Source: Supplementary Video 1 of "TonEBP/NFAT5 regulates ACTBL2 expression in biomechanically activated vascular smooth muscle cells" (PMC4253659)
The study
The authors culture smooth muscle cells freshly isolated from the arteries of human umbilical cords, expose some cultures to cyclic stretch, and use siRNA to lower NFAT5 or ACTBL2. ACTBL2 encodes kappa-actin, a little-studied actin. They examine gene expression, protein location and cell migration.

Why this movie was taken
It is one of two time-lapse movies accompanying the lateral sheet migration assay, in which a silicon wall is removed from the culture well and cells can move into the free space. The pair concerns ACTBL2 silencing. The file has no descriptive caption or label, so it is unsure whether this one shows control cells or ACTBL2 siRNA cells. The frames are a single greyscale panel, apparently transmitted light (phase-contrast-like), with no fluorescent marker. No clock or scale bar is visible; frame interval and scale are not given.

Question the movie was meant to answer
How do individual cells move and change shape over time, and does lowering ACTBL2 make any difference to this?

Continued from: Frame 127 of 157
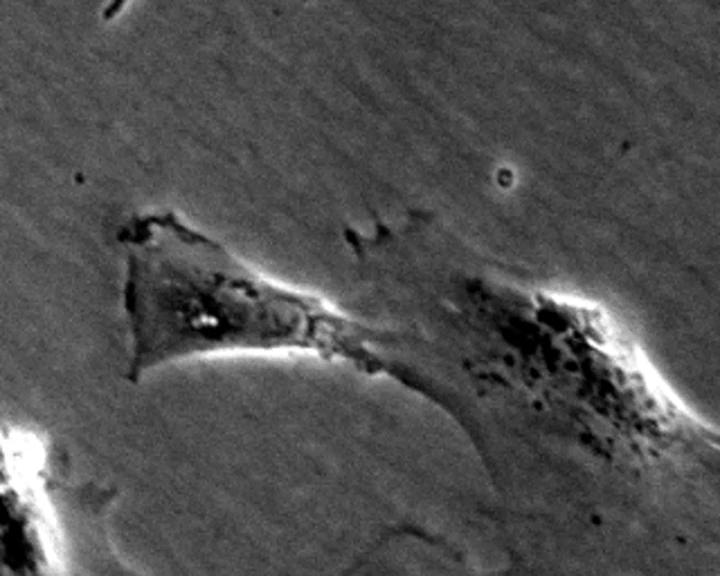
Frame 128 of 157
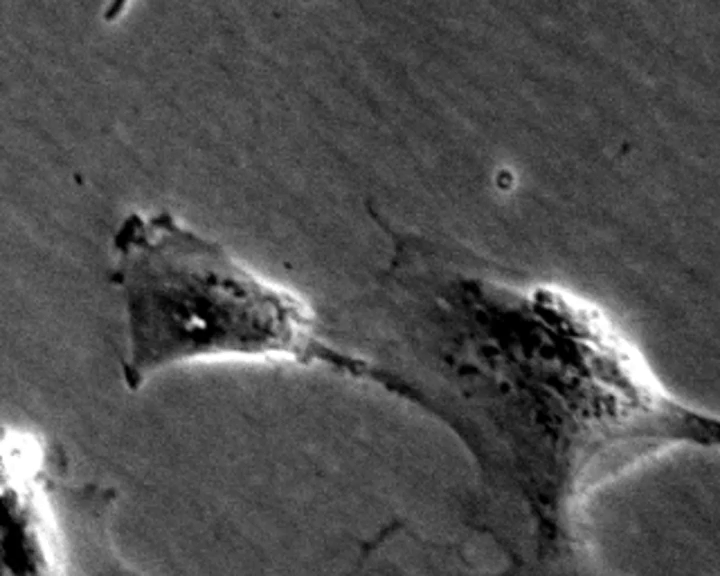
The neighbour abruptly pulls in its rear margin, and the first cell's body recoils from its tail in the same frame. The neighbour's broad rear sheet gives way to a smooth inward curve between two held points: a dark process leading backward and a dark strip running into its far front. The body thickens, brightens and narrows as its granules draw closer, so myosin tension probably overcame the adhesions between these two anchors. The pale band spanning the curve may be a thin membrane remnant.

The first cell's folded tail base collapses into a blunt, bright rear, leaving a thin, beaded cord still joined to the neighbour's edge. This is a partial release, with the tail uncut. Its winning corner condenses into dark knobs, and the opposite corner regains a small ruffle.

The neighbour's ruffle beside the first cell is replaced by a thin forked spike, probably a retraction fibre, so that front withdrew. Mechanical coupling through the contact could explain the shared timing, but so could coincidence or a common disturbance.

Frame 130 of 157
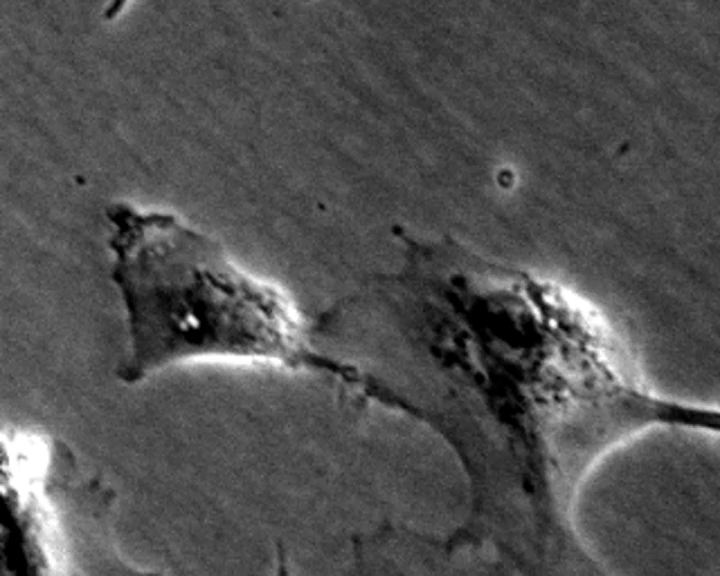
The neighbour relaxes after its contraction and respreads toward the first cell, while its rear stays anchored. Its bright, thick flank softens and its granules regroup around a dense, rounded central region, possibly over the nucleus. The double rear contour resolves by frame 129 into one smooth, inward-curved edge, with thin cytoplasm behind it. The pale band I called a membrane remnant is therefore more likely part of this rear sheet. The backward process thins and straightens into a cord, as expected of a tail under tension.

The forked spike shortens to a knobbed stub, which supports a retraction fibre. Beside it, a thin sheet edge and small dark fold appear at the first cell's blunt rear by frame 129, so the contact side protrudes again quickly and any inhibition is brief.

The first cell keeps its beaded tail connection. Its winning corner respreads from dark knobs into a ruffled edge, with small bright vesicles behind it by frame 130, probably new macropinosomes, while its opposite corner becomes blunt.

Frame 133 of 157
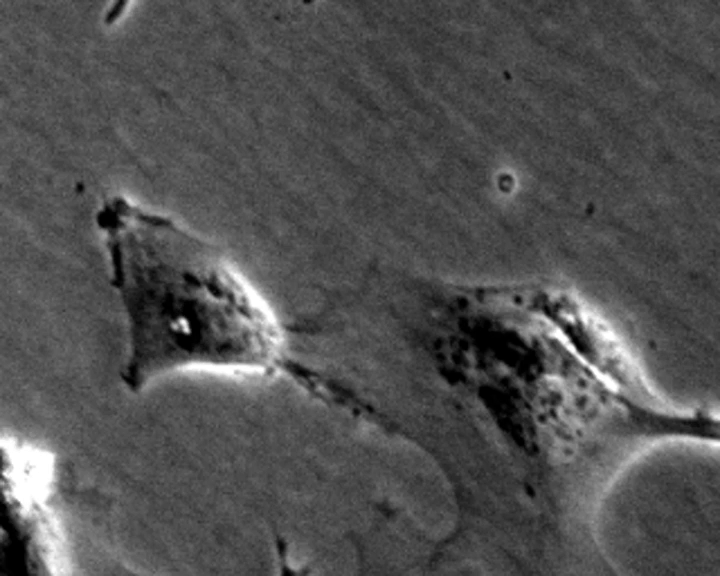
The neighbour keeps flattening as it recovers from its contraction, and its sheet follows the first cell's rear forward instead of withdrawing. Its dense granules loosen, its flank halo narrows, and its inward-curved rear edge eases outward beside the anchored cord, as expected if tension falls and cytoplasm respreads there. From frame 131, however, a bright ridge forms inside the flank and by frame 133 runs straight toward the cord. This is probably a membrane fold or thickened cortex in line with the remaining rearward pull, so tension may now be concentrated along one axis. The knobbed stub is gone by frame 131, leaving a smoother side margin.

The first cell draws its blunt rear modestly forward, with the beaded tail still stretched over or beside the neighbour's sheet. Its winning corner pushes slightly outward, while its ruffles condense into a dark knob and a separate short bar. The small vesicles behind that corner fade, too quickly to establish whether they were macropinosomes or bright gaps between ruffles.

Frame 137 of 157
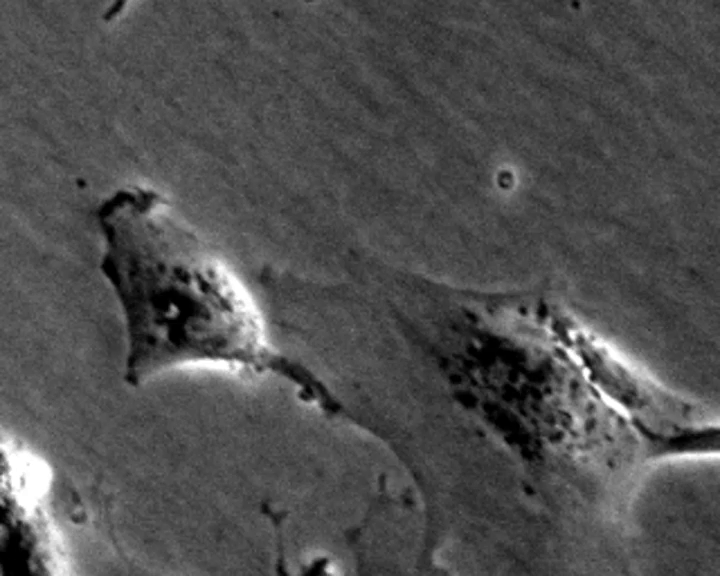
The neighbour continues to respread after its contraction, pushing thin cytoplasm out at both front and rear. Its packed granules separate into individual ones, the margin beside the cord fills outward, and its inward-curved front edge steadily advances. The bright ridge lengthens and becomes kinked as it reaches the cord, with flank cytoplasm spreading beyond it. This favours a membrane fold over a simple taut cortical cable, although pull from the anchored cord could keep it aligned.

By frame 137 a small dark ruffle lies along the sheet margin beside the first cell's flank, so the neighbour still protrudes near the contact.

The first cell's rear creeps forward while its tail shortens and thickens into a dark cord with a side knob, probably gradual retraction with membrane or cytoplasm bunching up, rather than another snap. Its leading knob breaks into scattered ruffles by frame 136, then regathers as a curved cap. Actin assembly is probably reorganising within the same corner, since the tip gains little ground and the opposite corner holds.

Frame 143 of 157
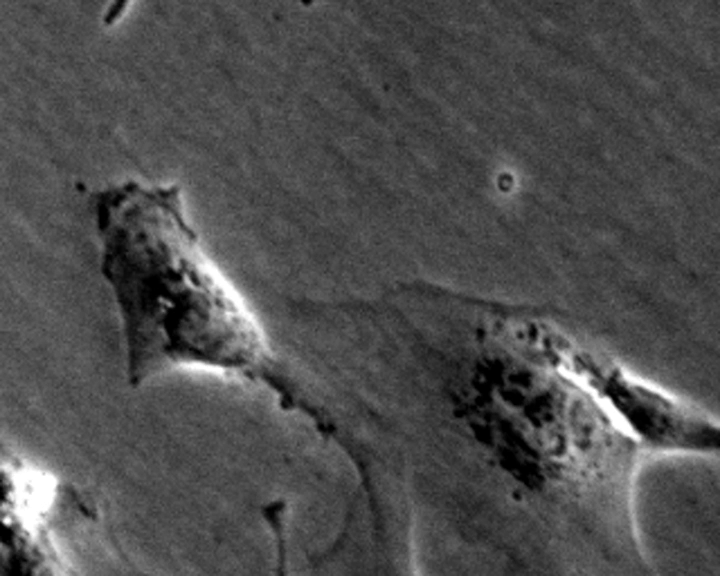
The neighbour shifts from respreading to tightening its rear while its front still advances, probably loading for another step. The kinked ridge straightens, thickens and brightens from frame 138, and the flank cytoplasm beside it gathers into a dark, compact wedge continuous with the cord. Pull through the anchored cord could draw a membrane fold taut, so fold and tension need not be alternatives. The rear edge becomes a sharp arc by frame 142, but nothing has let go.

At its front, the inward curve fills and bulges slightly outward by frame 140, while the margin beyond the first cell's tail also creeps outward. The granules part around a pale oval near the ridge, which may be the nucleus, rather than the dense region I suggested earlier.

The first cell broadens its curved cap into a blunt, two-cornered front by frame 143, with ruffles spreading along the flank facing the neighbour. Its tail base fills while the cord thins and becomes beaded, so the gradual retraction I inferred has not continued; its anchorage apparently persists.

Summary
These vascular smooth muscle cells migrate by coupling slow protrusion at the front to abrupt release at the rear. Actin assembly probably drives the ruffles and lamellae, adhesions hold the corners, and myosin tension builds until the weaker rear anchors fail. The isolated cell did this repeatedly: its first tail release came at frame 11, with further rear recoils at frames 28–30, 44, 52, 66–69, 77 and 93. Between releases its front corners competed, and the winner set the heading, as when the path turned by roughly 60 degrees over frames 52–69. One-sided releases left the other rear corner as a pivot.

A neighbour made a similar abrupt step at frames 86–88, contracted at frame 95 and then respread. Its sheet neared the first cell's rear by frame 93, and the two cells probably touched from frame 97. From about frame 94 the first cell's front slowed to roughly a quarter to a third of its earlier advance per frame; the cell then stretched its tail and lost its flank hold at frame 120. Both cells recoiled at frame 128, yet the beaded tail connection persisted to frame 143, the last new image (the file then repeats it to frame 157). Times are frame numbers because no interval is given.

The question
The movie answers the question partly. It shows clearly how individual cells move and change shape: fronts split and merge (frames 30, 46, 69, 115, 127), and rears release suddenly (frames 11, 44, 52, 77, 93, 128). The neighbours' releases at frames 87, 95 and 114 suggest a shared behaviour.

It does not show whether lowering ACTBL2 matters. The companion movie looks different: its main cell is elongated, sends out thin, branching processes instead of a broad ruffled front, and shifts by only about a fifth of this cell's net distance over the same number of frames, if interval and magnification match. Yet neither file names its treatment, and each follows essentially one cell, so the difference could be cell-to-cell variation. In other cells, ACTBL2 knockdown reduced migration (ovarian cancer, PMC8495414) and knockout altered lamellipodia and invasion (melanoma, PMC7870945). That makes an effect plausible without identifying which movie is which.

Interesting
First, both cells recoiled in the same frame (128) while joined by the tail connection. Force may pass between migrating cells through such links. Confidence is low: with about nine recoils in one cell and three in the other over 136 distinct images, one shared frame is expected by chance about one time in five if recoils are independent. At frame 11 the first cell also recoiled just as an untouching neighbour left the field. Laser-cutting the link during traction-force imaging would test this.

Second, bright vesicles appeared behind the ruffling front and moved inward, both while the isolated cell advanced (frames 33–46) and while its advance was slow (frames 97–127). This is probably macropinocytosis, with ruffles taking in fluid whether or not the cell travels; in fibroblasts macropinosomes are seen as phase-bright vesicles formed from ruffles (PMC4689489). Confidence is moderate; fluorescent dextran uptake, with and without a macropinocytosis inhibitor such as EIPA, would test it.

Third, the neighbour kept or regained protrusions beside the first cell (frames 112, 130, 137), so contact inhibition appears weak, local or brief. The first cell's slower front after the approach might be an effect of contact or of its held tail. Confidence is low to moderate, because the contact itself is unresolved. Membrane labels in two colours would define it, and many tracked collisions, with Rac activity reporters, would show whether contact suppresses protrusion. Comparing control and ACTBL2 siRNA cells would show whether kappa-actin affects any of these.

